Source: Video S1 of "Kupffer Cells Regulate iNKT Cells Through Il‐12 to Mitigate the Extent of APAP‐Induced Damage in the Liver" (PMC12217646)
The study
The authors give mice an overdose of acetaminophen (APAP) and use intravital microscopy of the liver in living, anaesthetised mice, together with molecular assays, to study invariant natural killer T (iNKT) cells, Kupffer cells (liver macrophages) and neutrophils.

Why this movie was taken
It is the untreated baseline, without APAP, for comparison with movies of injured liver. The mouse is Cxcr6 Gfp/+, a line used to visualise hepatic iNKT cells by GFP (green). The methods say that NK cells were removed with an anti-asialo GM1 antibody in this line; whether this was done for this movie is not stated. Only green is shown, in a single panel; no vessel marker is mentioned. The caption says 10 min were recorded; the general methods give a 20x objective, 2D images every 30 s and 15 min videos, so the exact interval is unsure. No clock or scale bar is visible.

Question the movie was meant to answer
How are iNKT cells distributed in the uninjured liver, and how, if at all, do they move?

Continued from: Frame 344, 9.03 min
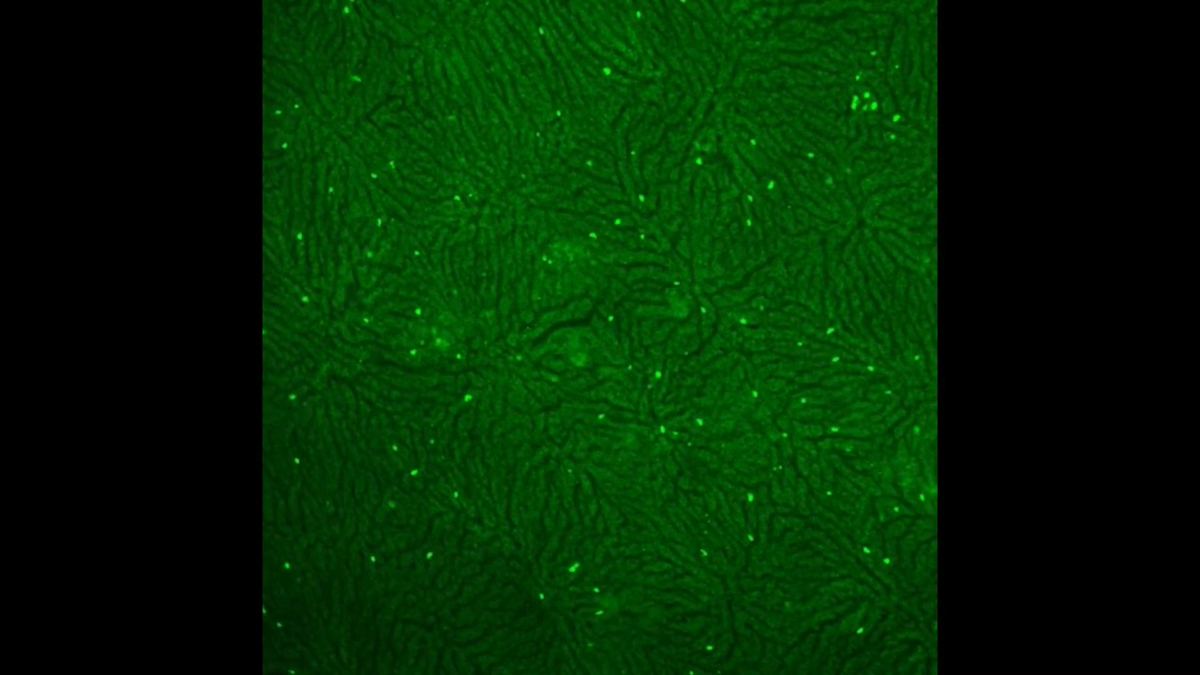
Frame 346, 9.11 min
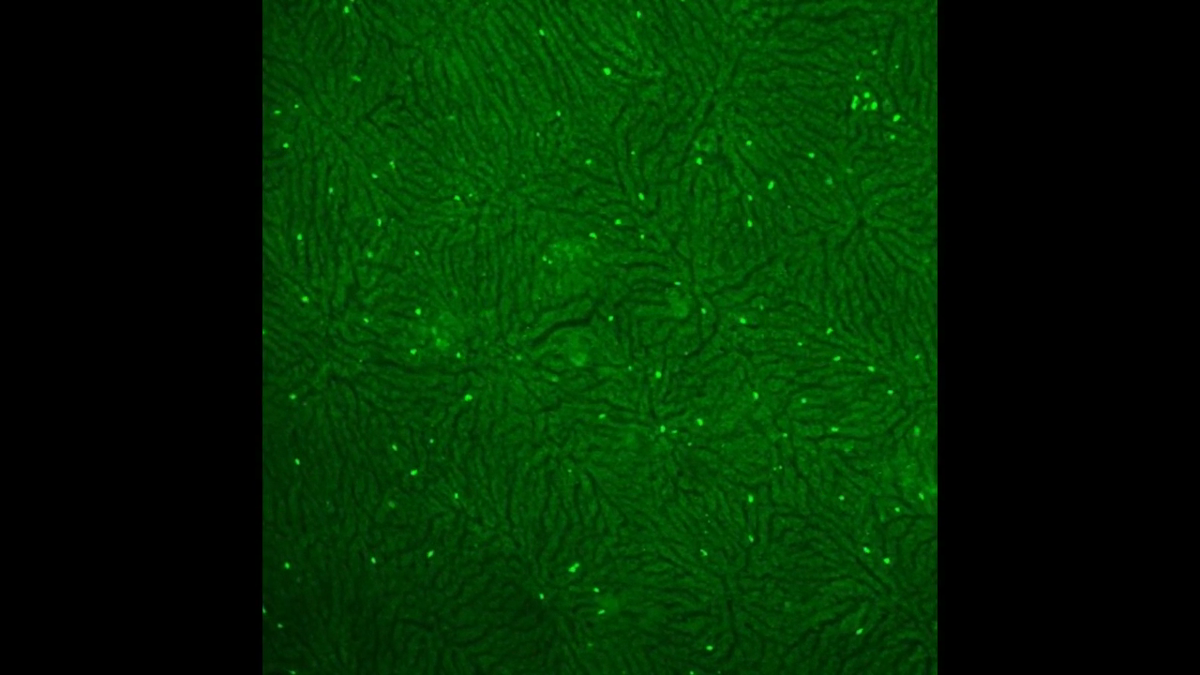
The GFP-positive cells hold their posts over these few seconds, and almost every one can be matched between the frames. At the slow crawling speeds seen earlier, each would cover only a fraction of a cell length, so this stillness says little about whether patrolling has paused.

One cell on the lower right side is the exception. A compact cell vanishes from its site and one of the same look appears about two cell lengths farther on, in a single step, while its neighbours stay put. That is several times the usual crawling step. A lymphocyte that briefly lets go of the sinusoid wall, is carried by blood and catches again would look like this, but two cells at different depths, one leaving focus as the other enters, cannot be excluded.

The two touching spots in the lower middle stay together, and a hooked cell to their right keeps its outline. At the lower-central venule, the smaller companion of the bright cell looks slimmer almost in place, perhaps reshaping within its sinusoid, but a change this small could also come from focus.

The plates and sinusoids keep their pattern, without the widespread appearances and losses seen at earlier abrupt steps. The upper cluster keeps its arrangement, so there is still no sign of recruitment.

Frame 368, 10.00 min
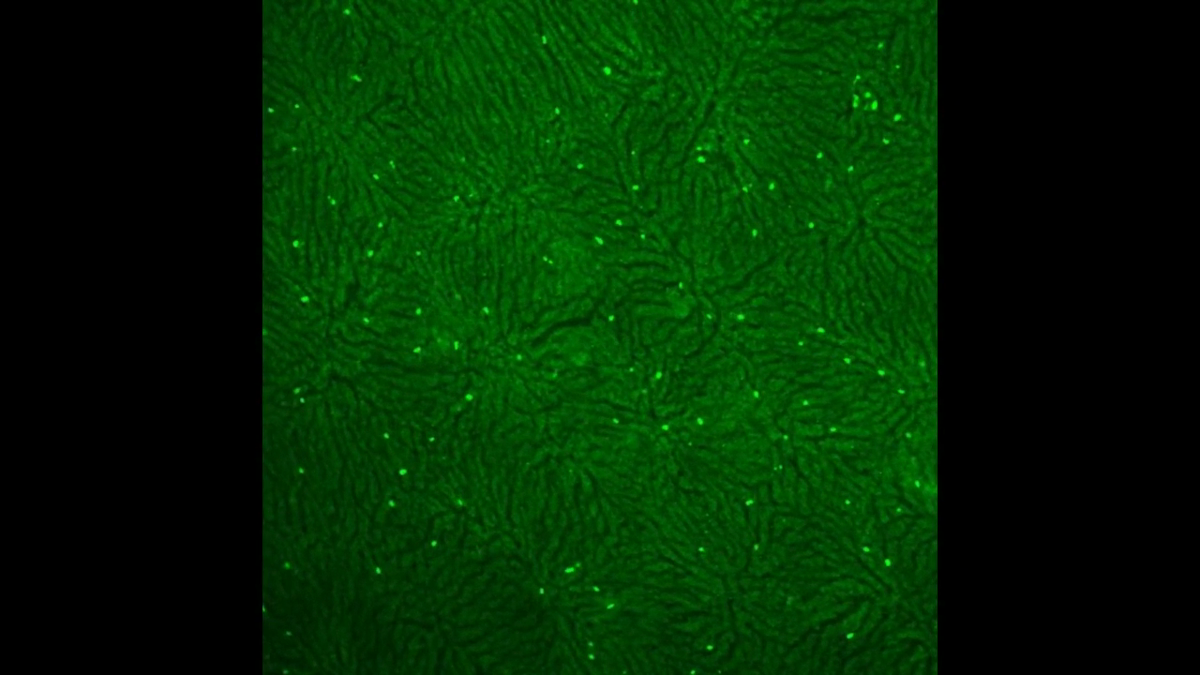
GFP-positive cells end the recording as they began, scattered and patrolling individually, with no gathering in the uninjured liver. One cell to the left of the lower-central venule creeps toward it by about two cell lengths in nearly even steps. Above the centre, an elongated cell lengthens and edges down and right while a nearby cell inches the opposite way, and the compact cell between them barely moves. Toward the right side, several cells shift outward by one to two cell lengths, but another heads inward. With the plates in register, these mixed headings again favour actin-driven crawling along sinusoids over drift or carriage in blood.

The two touching spots in the lower middle stay together, so settled and crawling states still coexist. A cell left of the centre brightens late as hazy patches fade, probably from a small depth change.

The upper cluster persists without clear growth. Over the whole movie, the baseline is surveillance without visible recruitment. Without a vessel marker, the intravascular location remains inferred, and GFP alone cannot prove that every cell is an iNKT cell.

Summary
GFP-positive lymphocytes, probably largely iNKT cells, patrol a liver whose plates and sinusoids look intact. About 100 are visible at any time, scattered mostly as single cells across many lobules from 0.00 to 10.00 min. Their pace is steady. In short early intervals most seem to hold their posts only because little distance accumulates; from 3.4 min on, in each interval of about 1.3 labelled minutes, about half of the traceable cells shift by more than half a cell length, the leaders by about three or more. About a quarter stay within a cell length for nearly the whole movie. Headings differ between neighbours while the plates stay in register, so actin-driven crawling along sinusoid walls is likelier than drift or carriage in blood. Some cells pause, then crawl, so resting and patrolling are partly interchangeable states. Contacts turn over: touching cells part by 4.64 min, and two cells meet and pass between 7.74 and 9.03 min. Abrupt appearances and losses, mainly before 3.4 min, came largely from depth shifts, because crawlers kept about their usual step across them. A doubled step near 5.0 min is instead probably a gap in the recording.

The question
The movie answers it partly. Distribution is clear in that plane: spacing is close to random throughout, with a few pairs and small groups and no general massing around venules, whereas the same measure finds clustering in the study's APAP movie of iNKT recruitment. Movement is clear qualitatively: slow, individual crawling without shared direction, alongside cells that barely move. Crawlers average nearly two cell lengths per labelled minute, the same order as the average of about 10 µm/min reported elsewhere (PMC4438604). A speed in µm/min cannot be given, because scale and frame interval are uncertain; a 30-s interval would make the pace several times slower. Intravascular position and flow are inferred without a vessel marker, and GFP alone does not prove iNKT identity.

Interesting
1. Some cells stay put. About 25, including a bright cell beside an upper venule and several near the centre, keep their sites from the first minute or so to 10.00 min; the tight pair next to that bright cell dims in place. They may be held by adhesion, or by contact with Kupffer cells. Persistence is fairly certain, cause unknown. Label Kupffer cells and block LFA-1 or CD1d.

2. Cells crawl toward and away from presumed central venules almost equally often, as in reports of random, flow-independent crawling (PMC4438604). Flow may therefore not set their heading. One cell seems to leap two cell lengths in a single step at 9.11 min, perhaps a brief detachment into the blood, or two different cells. Confidence is moderate for heading, low for the leap. Label plasma or inject beads, image faster, and compare each track with local flow.

3. Small groups have different fates. The upper-right cluster keeps its three main cells in place, while smaller spots between and beside them become distinct late, without traced convergence; slow growth is not excluded. The loose group lower on the right side spreads out by 6.37 min. The cluster could mark a local niche, or just better focus. Confidence is low. Record z-stacks, count cells through depth, and stain for CXCL16 and CD1d. Tracking photoconverted cells would separate arrival from focus change.

